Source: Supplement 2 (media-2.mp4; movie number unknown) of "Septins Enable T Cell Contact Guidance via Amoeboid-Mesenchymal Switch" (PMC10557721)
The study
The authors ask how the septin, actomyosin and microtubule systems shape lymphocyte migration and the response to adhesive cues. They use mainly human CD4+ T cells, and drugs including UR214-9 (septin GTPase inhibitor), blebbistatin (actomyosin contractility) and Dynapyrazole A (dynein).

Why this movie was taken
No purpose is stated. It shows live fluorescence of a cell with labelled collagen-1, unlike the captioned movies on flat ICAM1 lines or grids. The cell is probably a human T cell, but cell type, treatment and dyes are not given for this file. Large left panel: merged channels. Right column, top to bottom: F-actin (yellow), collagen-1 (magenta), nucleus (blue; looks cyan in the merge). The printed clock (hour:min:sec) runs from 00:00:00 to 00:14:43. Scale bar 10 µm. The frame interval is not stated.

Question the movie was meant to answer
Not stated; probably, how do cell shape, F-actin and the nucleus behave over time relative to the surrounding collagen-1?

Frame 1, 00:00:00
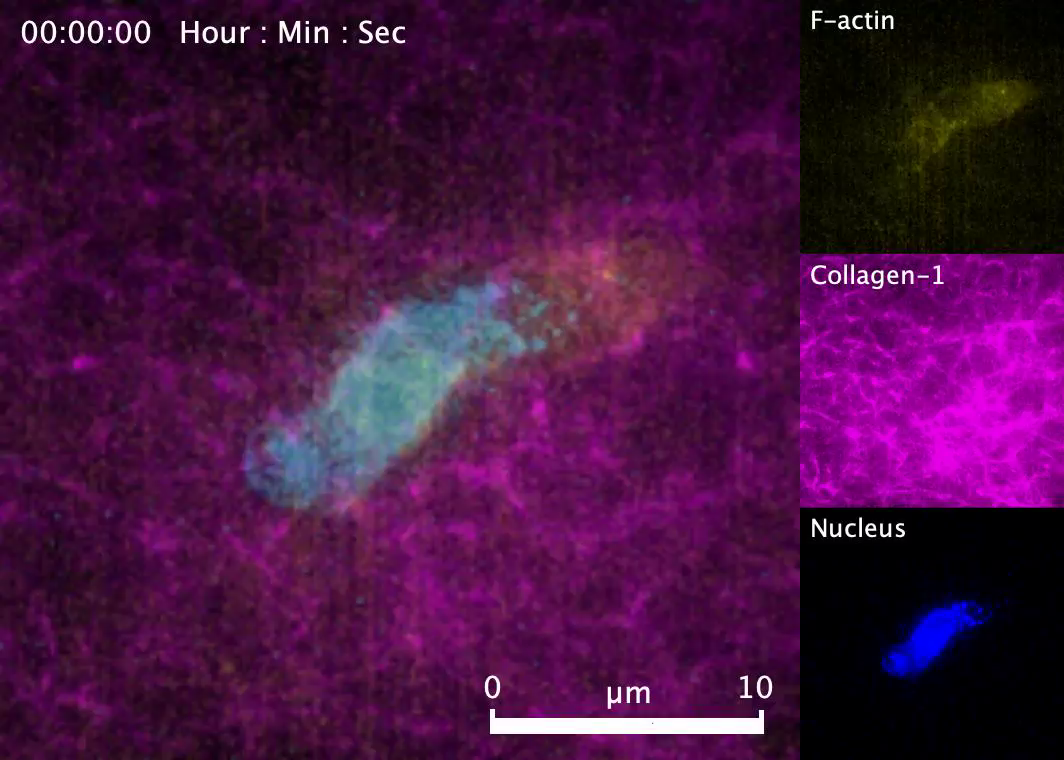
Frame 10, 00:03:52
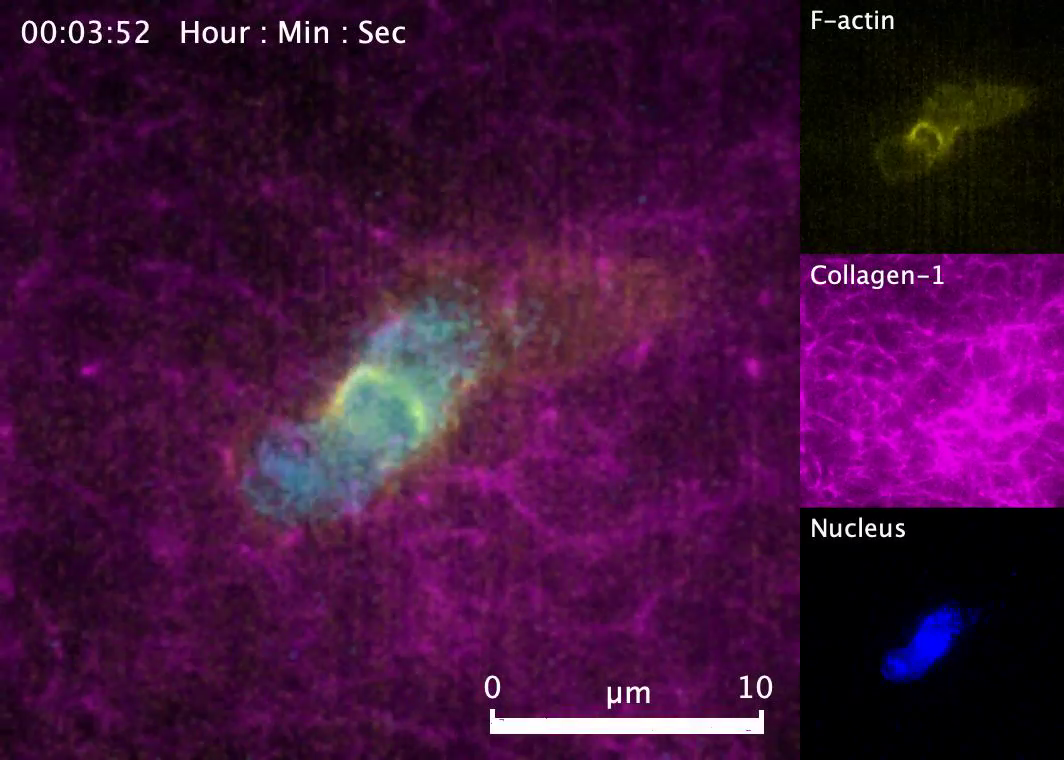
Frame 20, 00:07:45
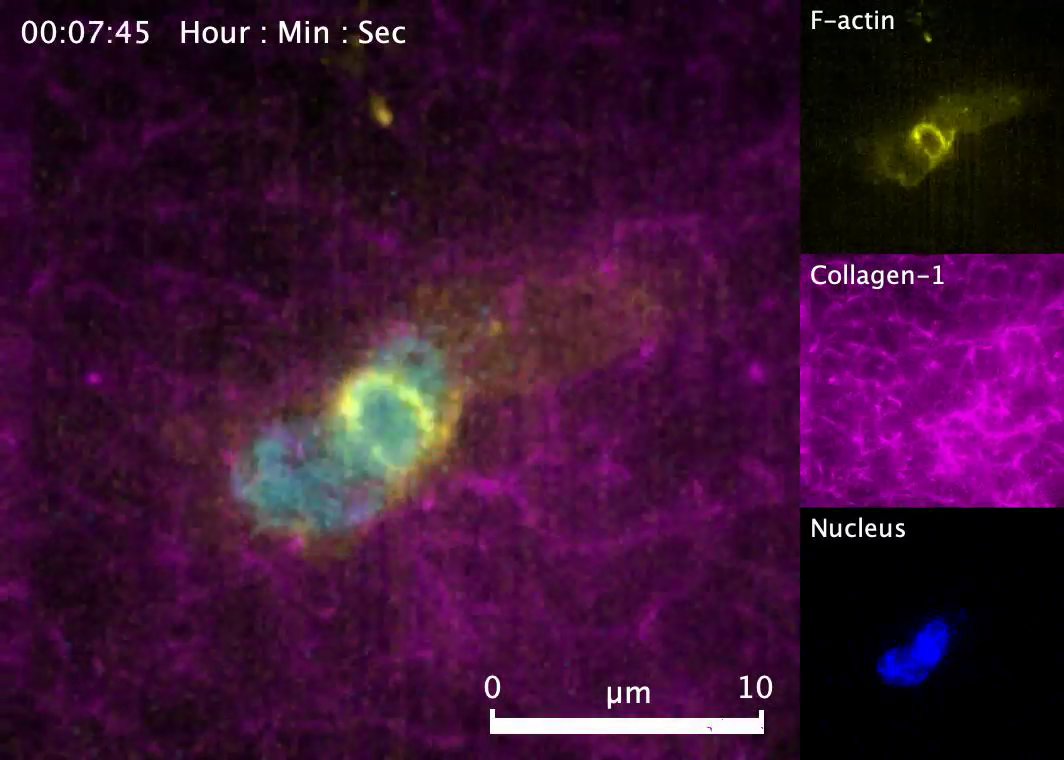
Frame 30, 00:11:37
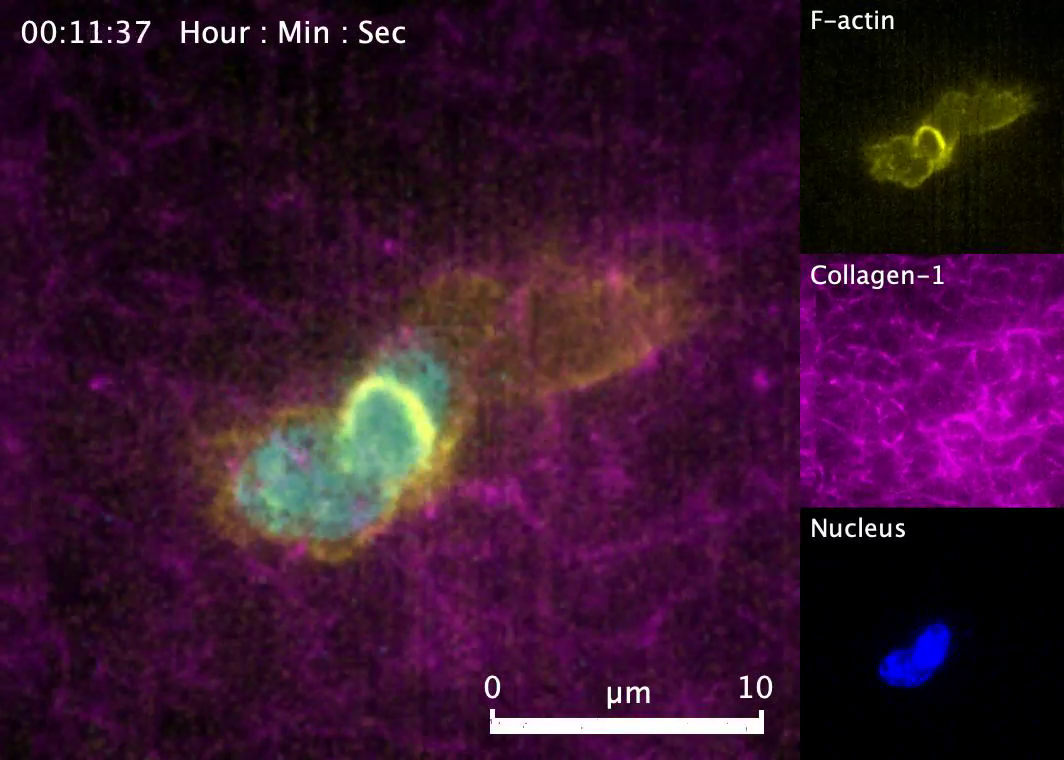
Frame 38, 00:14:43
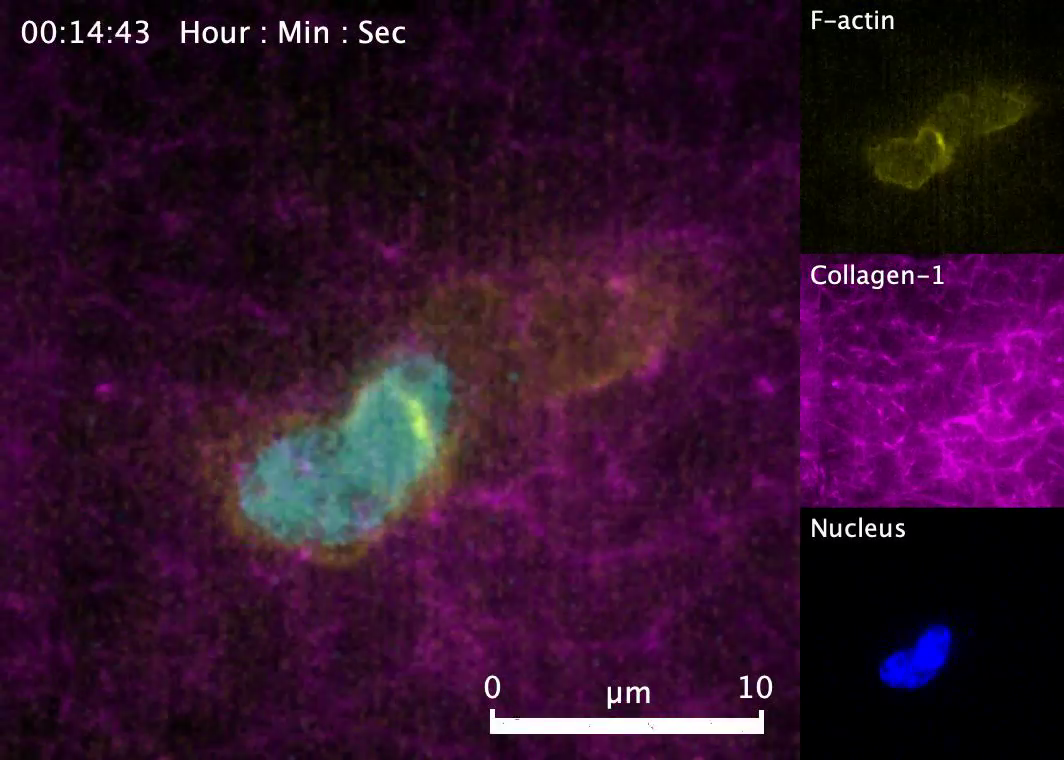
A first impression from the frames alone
Two-phase nuclear movement: translation into a ready-made pocket, then shortening from the rear against a stalled front. Seen: from about 00:01:33 to 00:03:52 the nuclear rear and lobe shift together; the lobe then stops by about 00:04:39 while the rear keeps coming until about 00:06:58. A faint F-actin rim stands beyond the lobe before the lobe moves, and the tail tip stays put. Inference: nuclear repositioning is uncoupled from cell migration. Rear pressure, pulling by microtubule motors at the lobe, or elastic recoil of a stretched nucleus would each fit. The order matters because the ring closes only at the end and so cannot have started the move.

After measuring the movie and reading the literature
Immune cell nucleus slips back, then forward
In one probable T cell in collagen, the front of the nucleus first drew back and then the whole nucleus slid about 2.5 micrometres past a nearly fixed arc of actin into the space it had just left, while the far tip of the cell stayed roughly in place; what moved it was not tested.

What drove this nucleus was not tested: the file has no myosin, microtubule or depth data and no known treatment. It is also one event in one cell, 20 time points looped four times.

What is seen is still clear. Between 2:19 and 4:39 the front of the nucleus advances 2.34 um and the rear 2.64 um, at nearly constant length. Signal leaves the region behind an actin arc and appears ahead of it, and nuclear texture flows the same way. The two limbs of the arc shift by no more than about 0.5 um, collagen only drifts, and the tail tip wanders 1-2 um. The translation half of the first reader's claim holds.

Three parts change. The nuclear front first moves back 1.4-1.6 um, from 0:00 to 1:33, so the 'ready-made' pocket is space it had occupied; the pocket later widens by about 1 um. Against a true retraction, the lost lobe signal does not reappear elsewhere. Second, shortening against the stalled front is small: about 0.4 um remains after a rebound, and sharpness, saturation and tail brightness all dip in those frames. Third, the arc is already strong at 1:33, before forward motion, so the order of events does not clear it as a cause.

Threading a constriction is likely but not shown. A waist of about 2.9 um forms just ahead of the arc's front limb, between a 4.6 um lobe and a 3.5 um body; there is none at the brighter rear limb. Rear pressure is my first choice at only 40%. The tail narrows, but also dims, and in media-3 the left nucleus is led by its front and stretches from 8.7 to 11.3 um before its rear catches up. Pulling remains open.

In media-3, 2 of 2 cells advance a nuclear lobe into an existing protrusion; only the left one first steps back. Constant-length translation followed by shortening did not repeat in the one passage measured. media-1 has no nuclear label.

The source paper does not show this experiment in the passages, five figures or supplementary pages opened. The nearest paper opened, PMC3777879, already shows T cells extending first and then squeezing the nucleus with myosin IIA. What is left is the back-step and re-entry past a fixed arc, in one cell. A same-group paper recalled from memory, not found, may cover it.

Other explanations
1. Tilt or focus change only: about 12%. For: nuclear signal falls 30% and partly recovers; the early lobe loss is not matched by a gain elsewhere; sharpness dip; rear speckles fade in place. Against: near-constant length, lobe gain 161k against rear loss 241k, one-way texture flow, static arc. It may well explain the late shortening, and part of the back-step.
2. Microtubule-motor pull at the front: about 20%. For: both ends move together here, front leads and nucleus stretches in media-3. Against: nothing measured; no centrosome or tubulin label.
3. Front actin expansion or bleb suction: about 15%. For: rim moves out about 1 um with the lobe. Against: most front ruffling follows after the nucleus stops.
4. Elastic recoil: about 10%. For: length 11.2 to about 8.5 um over the clip. Against: the largest drop accompanies the back-step; recoil alone does not shift both ends the same way.
5. A pocket newly built before the nucleus comes: unlikely, since the nuclear front lay there at 0:00; not excluded for the outer 1 um.
Shares in 2-4 and rear pressure (40%) are rough and overlap with mixed drives.

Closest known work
Nearest opened: PMC3777879 (passages). Activated T cells push front cytoplasm through endothelium first; myosin IIA around and behind the nucleus is needed to squeeze the nucleus through. Same: a front compartment exists before the nucleus enters. Different: endothelium; myosin and knockouts shown there. Left as new here: a back-step of the nuclear front followed by re-entry, and the edge-by-edge timing past a fixed actin arc, in one cell; I saw neither in the passages read.
PMC12307229 (passages): actin pool between front and nucleus in confined leukocytes pushes outward to dilate a path. Different: mainly dendritic cells, actin ahead of the nucleus.
PMC13689686 (passages): septins buffer actomyosin force on confined nuclei in U2OS and MDA-MB-231.
PMC4796365 (abstract only): perinuclear Arp2/3 actin in dendritic cells. PMC7480866 (abstract only): models of push-pull and rear squeezing.
From memory, not found in 4 searches, not opened: a 2024 report by the same group on septin-dependent cortical rings and peristaltic propulsion of T cells in collagen, which probably covers this behaviour.

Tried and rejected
My earlier statement that the right cell of media-3 shows no passage was wrong: a closer sheet shows a nuclear lobe growing at its front twice, while its centroid moves about 7 um. My earlier statement that shortening is absent from media-3 was too strong: its left nucleus shortens late while the front slows (1.3 um against 2.9 um at the rear, 417-454 s), after stretching, which is a different order. Four passes as repeats: rejected, one looped clip. Drift against frame 0: false jump, replaced by successive-frame and patch shifts. Mass conservation: fails, total signal falls 30% and the display saturates. Ring closure by angular coverage: unusable, background fills it. Arc/tail ratio after 3:06: inflated by tail dimming. Tail narrowing as proof of pressure: rejected, same-time dimming. Single-object tracking of media-3: switched lobes, replaced by two-lobe mask. Local collagen deformation: none above drift.

